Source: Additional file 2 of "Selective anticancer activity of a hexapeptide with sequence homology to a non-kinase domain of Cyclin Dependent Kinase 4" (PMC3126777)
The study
The authors test what small peptides containing the sequence PRGPRP, taken from an external loop in the C-terminal region of the cell cycle protein Cdk4, do to human cancer cell lines and to non-cancer human cells in culture. One of these peptides is a cyclic version called THR53.

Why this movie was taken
It is the untreated control for a companion movie of the same cell line in 200 µM THR53. It shows NCI-H460 human non-small cell lung cancer cells in Ham's F12 medium + 10% FCS, with no THR53. Single panel, greyscale transmitted-light time lapse (phase contrast by appearance; the paper does not name the optics for this movie). No fluorescent marker is described. Magnification ×40; no scale bar. One frame every 20 min, played at 7 frames per second. The printed clock runs from 30 hr to 95 hr; the paper does not state what time zero is for this control.

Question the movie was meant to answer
How do untreated H460 cells behave over this period, in number, shape and fate, as a baseline for comparison with peptide-treated cells?

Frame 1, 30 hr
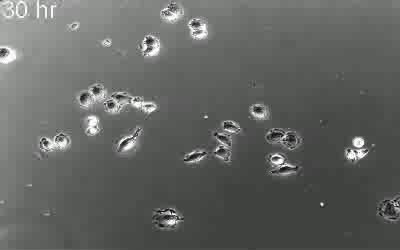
These are NCI-H460 cells, a line from a human lung carcinoma, growing on the dish floor in serum-containing medium without peptide. Serum growth factors normally raise cyclin D, which partners Cdk4 to phosphorylate Rb and so helps release the cell from G1 into DNA replication. In other work H460 has been found to lack the Cdk4 inhibitor p16, so this entry gate is probably loosely guarded. THR53 carries a sequence from a Cdk4 surface loop; this control asks what the cells do without it, namely how often they divide, what shapes they take and how many die.

At 30 hr the population is sparse, roughly thirty cells with most of the substrate free, so crowding should not yet limit growth. Many cells sit in pairs or small clusters, probably sisters that stayed together after division, although cells may also have settled or migrated together. Attachment varies: some cells are spindle-shaped, one drawing out a long process that suggests polarised, adherent migration, while others are flattened ovals or still compact. A few are rounded and phase-bright, which means thick and weakly spread. They could be in mitosis, newly divided, loosely attached or dying, and only their later fate can separate these.

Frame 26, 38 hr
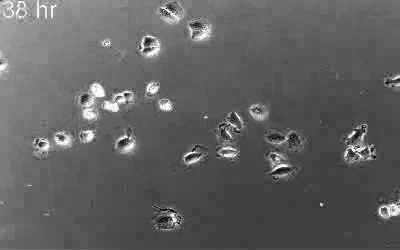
The untreated cells are cycling: division adds cells while sisters spread and crawl apart. The rounded cell above the two small ones is followed by two elongated cells by about 35 hr, so it was most likely in mitosis, when cells loosen adhesions and become thick. In the left-hand cluster a flattened cell rounds up near 36 hr and is two smaller cells by 38 hr. The large flat cell at the lower right margin likewise gives way to two compact, bright ones. Two more cells in the left cluster are now bright, one with two lobes, probably dividing or about to.

Fates after division differ. The compact pair below that cluster separates over several hours, whereas the upper pairs stay together and flatten against a sharper shared border, suggesting cell-cell adhesion. The spindle cell shortens its process with little net movement, weakening my earlier reading of migration. I see no clear death.

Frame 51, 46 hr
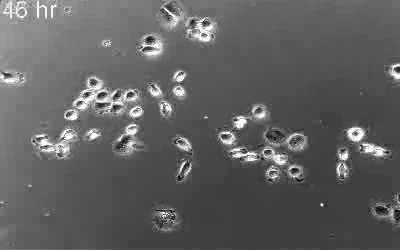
The untreated population is in a burst of division: about 35 cells become roughly 50 with no obvious death. The bright cells I flagged in the left cluster do divide by 39 hr. Two neighbouring cells on the right of the central group, one oval and one spindle-shaped, are two-lobed together at 40 hr and four cells by 42 hr. Such close timing would fit sisters sharing a cycle phase, though I cannot trace their birth. A lone spindle cell between the left cluster and the central group rounds, divides by 43 hr, and its daughters elongate and crawl apart. Two compact neighbours each divide around 43–45 hr after staying bright for hours, so brightness alone is not mitosis.

Cycling is uneven. One upper pair becomes four cells within tight contact, while the other two pairs and several large flat cells do not divide. The spindle cell with the long process, below the left cluster, rounds at about 39 hr and is two-lobed near 40 hr, but the furrow does not part it: by 41 hr it respreads as one broad body with two dark centres and a thin process. That suggests failed cytokinesis and a binucleate cell, though two overlapping daughters could look the same. The small cell now beside it comes from another division.

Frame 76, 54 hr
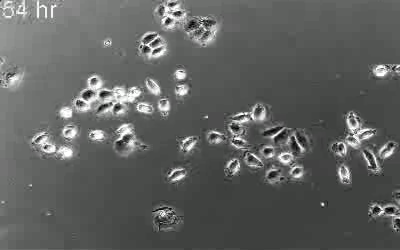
The untreated cells keep cycling, raising the population from about 50 to roughly 65–70, again with no clear death. Cells that lagged now divide: the lowest of the three upper pairs rounds and becomes at least four cells by 50 hr, and the topmost pair begins at about 52 hr. The two large flat cells in the central group are replaced by four by about 50 hr. This corrects any impression that flat cells had left the cycle; they were probably in a long interphase. The broad, possibly binucleate body and the large granular cell below remain undivided.

In the left cluster, several cells turn bright from 50 hr and some are lobed by 54 hr, about 12–15 hours after divisions there. Some may be entering a second mitosis, though brightness alone cannot prove it.

Contact differs between families: the upper ones stay packed with shared borders, while cells near the right margin spread apart. One central daughter becomes three-cornered near 50 hr, then elongates along a new axis, suggesting competing protrusions before it repolarises.

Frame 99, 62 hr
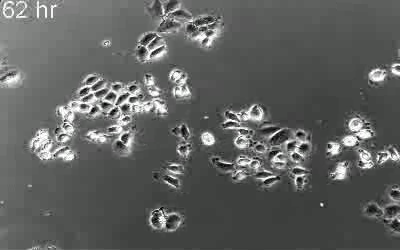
The untreated cells are passing through a second wave of division, taking the population from about 65–70 to more than 100 with no clear death. Many of the left cluster's bright cells do divide, mostly by 59 hr, and their daughters flatten into a tightly bordered sheet. Growth here is outpacing dispersal, and adhesion probably helps hold the sheet together.

The two separate cells just left of the central group, probably the lone spindle's daughters, round together at 57 hr, split by 58 hr and elongate by 59 hr. If that lineage is right, their cycle took about 15 hours and the sisters stayed nearly synchronous. Near the right margin, several cells round at 59–61 hr and become doublets.

Timing still varies. The tight upper four do not divide, while one neighbouring family, last divided at 42–44 hr, does so near 59 hr. The large granular cell, flat and undivided for more than 30 hours, draws in at about 61 hr, becomes two bright round bodies within about 40 minutes and respreads as two dark, smooth daughters by 62 hr. That is a late division, so its long quiet spell was slow cycling rather than exit from the cycle. The broad, possibly binucleate body persists.

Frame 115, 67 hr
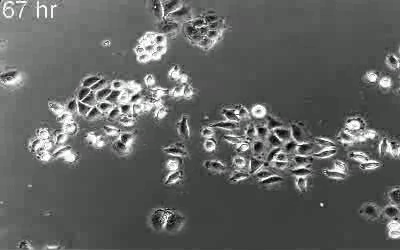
The untreated cells are still dividing, and the late-cycling families are now catching up. The tight upper four stay flat until about 65 hr. They brighten from 66 hr, and by 67 hr the colony is about eight small, bright cells, so all four have probably divided within an hour or so. This family last divided at about 49–50 hr, making this cycle about 17 hours, against about 15 for the spindle lineage. Relatives therefore seem to keep time together while families differ, perhaps through inherited levels of cyclins or Cdk inhibitors.

Near the right margin, the doublets become paired spindle cells by 63–64 hr as daughters rebuild adhesions and extend. The lone rounded cell left of the central group splits by about 63 hr, and the one at upper right by 64 hr. The two daughters of the granular cell flatten against a shared border and regain a grainy look, as expected when cells respread after mitosis.

One large, rounded right-hand cell stays bright for five hours without clearly dividing: delayed mitosis or poor attachment are possible. I see no clear death.

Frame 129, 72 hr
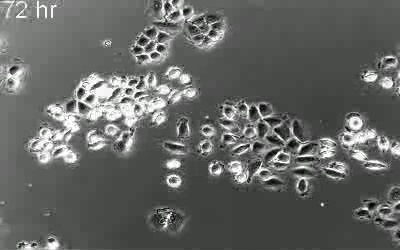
The untreated cells keep dividing, taking the population to roughly 150 with no clear death. The tight upper colony confirms its synchronous division: its small, bright daughters flatten by 69 hr into a polygonal sheet, rebuilding contact with substrate and neighbours within about two hours. The topmost family follows, with several smaller cells by 71–72 hr, about 18 hours after its last division.

In the left cluster, bright cells on the side facing the central group resolve into small flattening cells by 71–72 hr, while cells on the far side are only starting to round. This staggering probably reflects neighbouring families at different cycle phases rather than a signal spreading between cells. Single cells also divide: one atop the central group by 68 hr, one at the left margin by 70 hr.

The large rounded right-hand cell is still undivided after about ten hours, too long for ordinary mitosis; arrest or poor attachment remain possible. The granular pair has become coarser and its two bodies less distinct, as the sisters spread thinner against each other in interphase.

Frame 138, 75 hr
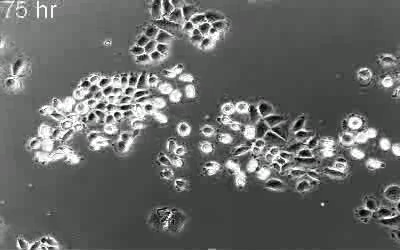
The untreated cells are entering a third round of division, now strongest in the central group, and the population is probably above 170 with no clear death. The probable spindle lineage, the column left of that group, gives the best timing: its lower two cells split just after 72 hr, the next by about 73 hr, and the fourth rounds only at 75 hr. Three of the four therefore repeat a cycle of about 15 hours, while the fourth shows relatives drifting out of step.

Mitosis itself is quick: a large flat cell on the right of the central group rounds, becomes two-lobed and separates within about an hour, and its daughters then lengthen. Lower in the group, bright cells give small, tightly packed daughters, while several angular flat neighbours remain in interphase.

The left cluster's upper part flattens into a continuous sheet as daughters respread, but its edges hold many rounded cells. The large rounded right-hand cell is still undivided after about 13 hours, and the granular pair is unchanged.

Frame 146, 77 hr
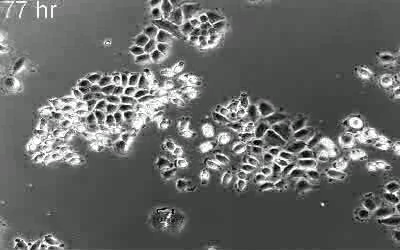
The untreated cells are completing much of this third round of division, and the population probably passes 200 with no clear death. The pair of rounded cells at the upper left of the central group divides almost together around 76 hr, and by 77 hr the daughters spread into angular cells touching their neighbours. Most of the bright cells lower in that group become small oval daughters, so here brightness did mark mitosis. Cells on the left cluster's side facing this group also split into smaller, bright cells that are still poorly spread.

The fourth cell of the probable spindle lineage is two bodies by 77 hr, four to five hours behind its relatives. Its cycle therefore took about 19 hours against their 15, so differences in cycle length, even between sisters, are eroding synchrony. Cells along the outer edge of the right-hand upper colony round near 76 hr and give small daughters, while the adjoining lower-left family stays flat.

Three cells left of the central group remain rounded. The large right-hand cell is undivided after about 15 hours.

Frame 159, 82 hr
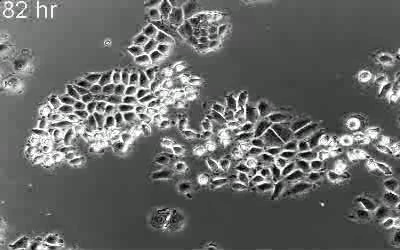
The untreated cells finish much of the third division wave and shift toward respreading, with the population probably near 250. Of the three rounded cells left of the central group, the lowest is two-lobed by 78 hr and the uppermost gives elongating daughters by 80 hr. The third stays bright until about 81 hr, then appears as smaller bodies, so they were probably in mitosis but out of step.

Recent daughters at the central group's upper edge lengthen into fingers pointing into free substrate by 80 hr. They probably protrude where no neighbour blocks them, whereas those inside the left sheet flatten into polygons. Small cells now nearly bridge the two groups.

Two cells at the left margin lose their sharp outlines from about 80 hr as they spread broad and thin; neither rounds up, shrinks or breaks apart, so this is weak evidence for death. The large right-hand cell is undivided after about 20 hours but still has a thin, changing fringe around it, so it is alive and attached. A neighbour above it has rounded since about 80 hr.

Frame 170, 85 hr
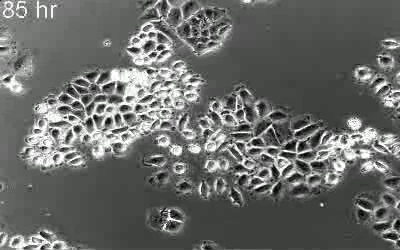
The untreated cells open another round of division while daughters of the last one flatten, taking the population to roughly 270. In the left sheet, flat cells along the upper edge turn bright from about 84 hr, and by 85 hr a run of neighbours is rounding, probably relatives entering mitosis together; their daughters are not yet resolved. The lower-left upper family, flat since its division near 67 hr, also gives rounded and smaller cells by 85 hr, a cycle of about 18 hours. At the left margin, a thinly spread cell rounds and is two cells by 85 hr, so its earlier faint outline was not death.

Rounding can also be reversed: below the central group, a cell that has been bright and round since about 81 hr respreads by 84 hr as a single upright spindle, with no second body.

The right half of the granular pair rounds at 83 hr and becomes two smooth cells within an hour. This is a second late division, about 22 hours after the first, while its sister stays flat.

The large right-hand cell loses its smooth ring and surrounding fringe at about 83 hr and is evenly lumpy by 85 hr. After more than 20 hours rounded this is probably the start of death, though an abnormal mitosis is possible.

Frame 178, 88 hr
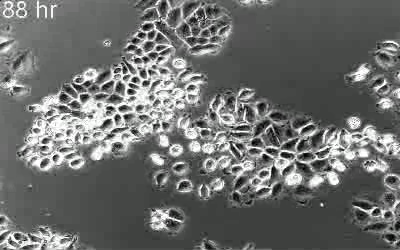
The untreated cells carry the new division round through the left sheet, family by family. The rounded run along its upper edge resolves into small flat cells from 86 to 88 hr, confirming mitosis. A second patch begins rounding on the far left at about 86 hr and reaches the sheet's middle by 88 hr, probably through clustered relatives with staggered cycles rather than a travelling signal. The lower-left upper family flattens into small polygons and now meets the left sheet, so expansion is joining colonies.

At the lower right, one cell rounds at 86 hr, is two round bodies by 87 hr and two small, flattening cells by 88 hr, showing how quick mitosis is. Flat cells along the central group's lower edge round from 87 hr, probably starting its next round.

The undivided granular half of the isolated group draws in its margin from about 87 hr and is bright and two-lobed at 88 hr, which makes mitosis likelier than death. The lumpy right-hand cell neither divides nor respreads and looks about a fifth smaller than at 84 hr. Shrinking with a coarse texture fits a dying cell that stays attached better than one delayed in mitosis.

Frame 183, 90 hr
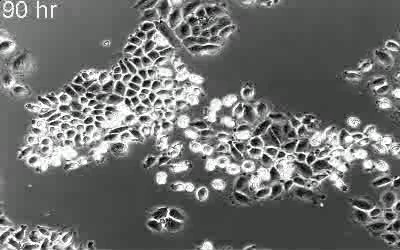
The untreated cells move the fourth division round into the central group while the left sheet completes much of its own. On the central group's upper right edge, neighbouring cells round just after 88 hr, become a cluster of small cells by 89 hr and are flattening by 90 hr. Finger-shaped cells on its upper left edge withdraw and round from 89 hr; they are probably entering mitosis, about 10 hours after spreading, though only their division would prove it.

Between the groups, several free cells round or become doublets, and one pair extends as spindle daughters. In the left sheet, much of the bright middle flattens into small polygons, whereas cells along its lower edge are now rounding.

The two-lobed half of the isolated group is two smooth, flat cells by about 89 hr, giving a four-celled colony and confirming division. It comes about 27 hours after the first division there and five hours after the sister's, so even sisters can differ widely in cycle length. The large lumpy right-hand cell remains undivided and unfragmented but continues to shrink, so it is probably dying.

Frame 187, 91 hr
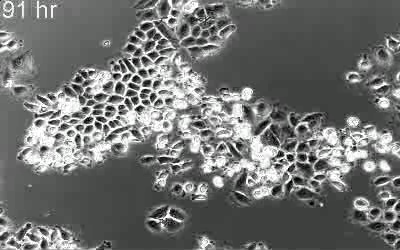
The fourth division round now reaches cytokinesis in the left part of the central group. The finger-shaped cells that withdrew and rounded along its upper left edge give way to smaller, flattening bodies by 91 hr, so they probably were in mitosis, about 10 hours after spreading. Their daughters help close the gap to the left sheet, through division as well as spreading.

One free cell below the group gives the clearest timing: an open oval at 90 hr, it rounds within about 20 minutes, becomes lobed and is two bodies by 91 hr. Its rounded neighbour does not divide, so time spent rounded varies. A row of bright cells nearby becomes many small ones, while flat cells just to their right now round, carrying division into the polygonal area.

In the left sheet, another patch near its outer upper edge brightens, probably entering mitosis, while the centre stays flat. The four-celled colony does not divide, and the lumpy right-hand cell is still intact.

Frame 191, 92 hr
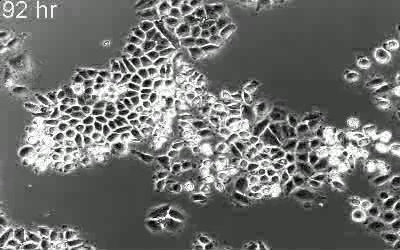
The fourth division round now yields a crop of daughters in the lower central group. The bright cells that had rounded beside the polygonal area resolve into a nest of small, bordered cells by 92 hr, so most of them were in mitosis. Crowding is evidently not yet stopping entry into division, even though these daughters have little room to spread.

A rounded cell on the group's top edge stays bright for about an hour, becomes lobed and ends as two elongated cells, showing that respreading is quick where substrate is free. At the lower right, an open oval rounds and brightens, then elongates and is probably two small bodies by 92 hr, while the cell below it rounds. The free rounded neighbour I called undivided elongates and gives way to smaller bodies, so it was probably just later in mitosis.

Free cells at the upper right are now rounding, perhaps the next to divide. The four-celled colony and the lumpy right-hand cell are unchanged.

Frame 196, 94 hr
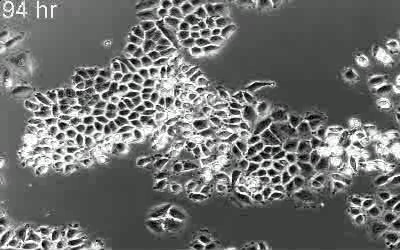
The fourth division round is shifting from mitosis to respreading in the lower central group. The nest of new daughters flattens into polygons by 93 hr, rebuilding contact with substrate and neighbours despite the crowding. Beside it, an open oval cell rounds and brightens by 93 hr and is replaced by small, lumpy bodies by 94 hr, probably new daughters. At the lower right, the bright round cell becomes lobed and then small flattening cells, confirming mitosis.

Rounding is not always followed by visible division. A spindle cell at the group's lower left draws in its process and rounds by 93 hr, then respreads without a clear second body. Of the rounded upper-right cells, the largest becomes bright and lobed, but the lowest loses its brightness undivided, so my expectation holds only partly.

Where substrate is free, one recent daughter on the top edge stretches into a long spindle. At the seam with the left sheet, cells stay bright, probably squeezed or overlapping. The four-celled colony is unchanged. The lumpy right-hand cell is still a shrunken, unspread remnant, and apart from it I see no sign of death.

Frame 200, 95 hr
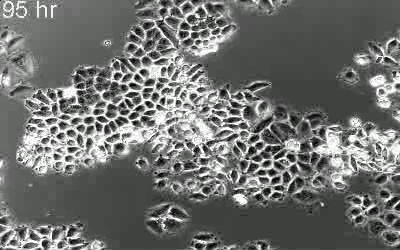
The untreated population is still proliferating at the end of the movie, with new cells entering mitosis while earlier daughters spread. At the central group's lower edge, a flat cell rounds and turns bright within about 40 minutes and is elongated, perhaps two-lobed, by 95 hr. Beside it, the lumpy bodies flatten into small polygons, confirming them as daughters. The bright, lobed upper-right cell also gives separate, angular cells, while an open oval below it rounds.

A cell inside the polygonal area and a strip along the upper colony's lower edge have just brightened, probably the next to divide, so crowding has not shut the cycle down. The spindle cell at lower left rounds again without dividing, probably adjusting its adhesion. The four-celled colony stays undivided.

From about thirty cells to roughly 400 in 65 hours implies a doubling time near 18 hours, a little longer if colonies that crossed the field edge are left out. That fits the individual cycles of about 15 to 19 hours seen in most families. With one probable death, the shrunken right-hand cell, this is the proliferative baseline for the THR53 comparison.

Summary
Untreated H460 cells in serum keep turning through the cell cycle. A flat, attached cell grows in interphase, loosens its adhesions and rounds for mitosis, splits, often within about an hour, and its daughters respread within about two. Serum signalling through cyclin D-Cdk4 and Rb normally permits this cycle, but nothing here reports Cdk4 activity.

At 30 hr, about thirty cells sit sparsely, many in pairs. Division waves follow at about 38-46, 54-62, 70-82 and 84-95 hr, overlapping because families run out of step. The count passes 100 by 62 hr, 200 by 77 hr and reaches roughly 400 by 95 hr. Daughters that stay in contact flatten into polygonal sheets, while those with free substrate elongate or move apart. Expansion joins the upper colonies to the left sheet by about 90 hr, and the left sheet to the central group by 95 hr. Cells inside the crowded areas still enter mitosis.

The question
Untreated cells proliferate more than tenfold in 65 hours, an overall doubling time near 18 hours. They alternate between flat or spindle-shaped interphase and brief rounding, form cohesive sheets, and show one probable death. The 30, 62, 77 and 95 hr frames show the increase; 90 hr shows many rounded cells, and by 95 hr much of that area has flattened into new polygons. In the companion THR53 movie, by contrast, many cells become shrunken, granular and immobile and the field stays sparse.

The movie answers clearly for number and shape, and partly for fate. Late counts are estimates, colonies enter across the field edge, and rounding alone proves neither mitosis nor death: some cells round and respread undivided. It is one field with an undefined time zero.

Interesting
Relatives divide together, but not perfectly. The probable spindle lineage repeats cycles of about 15 hours (43, 57-58, 72-73 hr), with one cell four to five hours late. One upper family divides at 49-50, 66-67 and 85 hr, cycles of about 17 and 18 hours. Inherited cyclin or Cdk-inhibitor levels could set the pace. I am fairly confident of the synchrony, not the cause; lineage tracking with FUCCI and a CDK2 activity sensor would test it.

The isolated granular cell is slow: it divides at 61-62 hr, and its daughters divide at 83 and 88 hr, cycles of about 22 and 27 hours. It may be a slow-cycling subclone, damaged, or short of neighbour signals. I am confident of the divisions; comparing isolated with grouped cells, and staining for p21 and γH2AX, could separate the causes.

The spindle cell with the long process rounds at 39 hr, furrows, then respreads as one body with two dark centres, and it appears still undivided at 95 hr while its neighbours divide several times. This would fit failed cytokinesis followed by arrest. H460 has wild-type p53 (PMC3495968), and p53 can hold tetraploid cells in G1 (PMC4224386), although failed division alone need not arrest cells (PMC554097). Neighbours partly cover it late on, so a nuclear marker is needed to prove two nuclei.

One large right-hand cell stays rounded from about 62 hr, turns lumpy at 83-85 hr and then shrinks by about a third without dividing or respreading. Death after a long mitotic arrest, or after poor attachment, is the likeliest reading; live DNA, cyclin B and caspase reporters would decide.

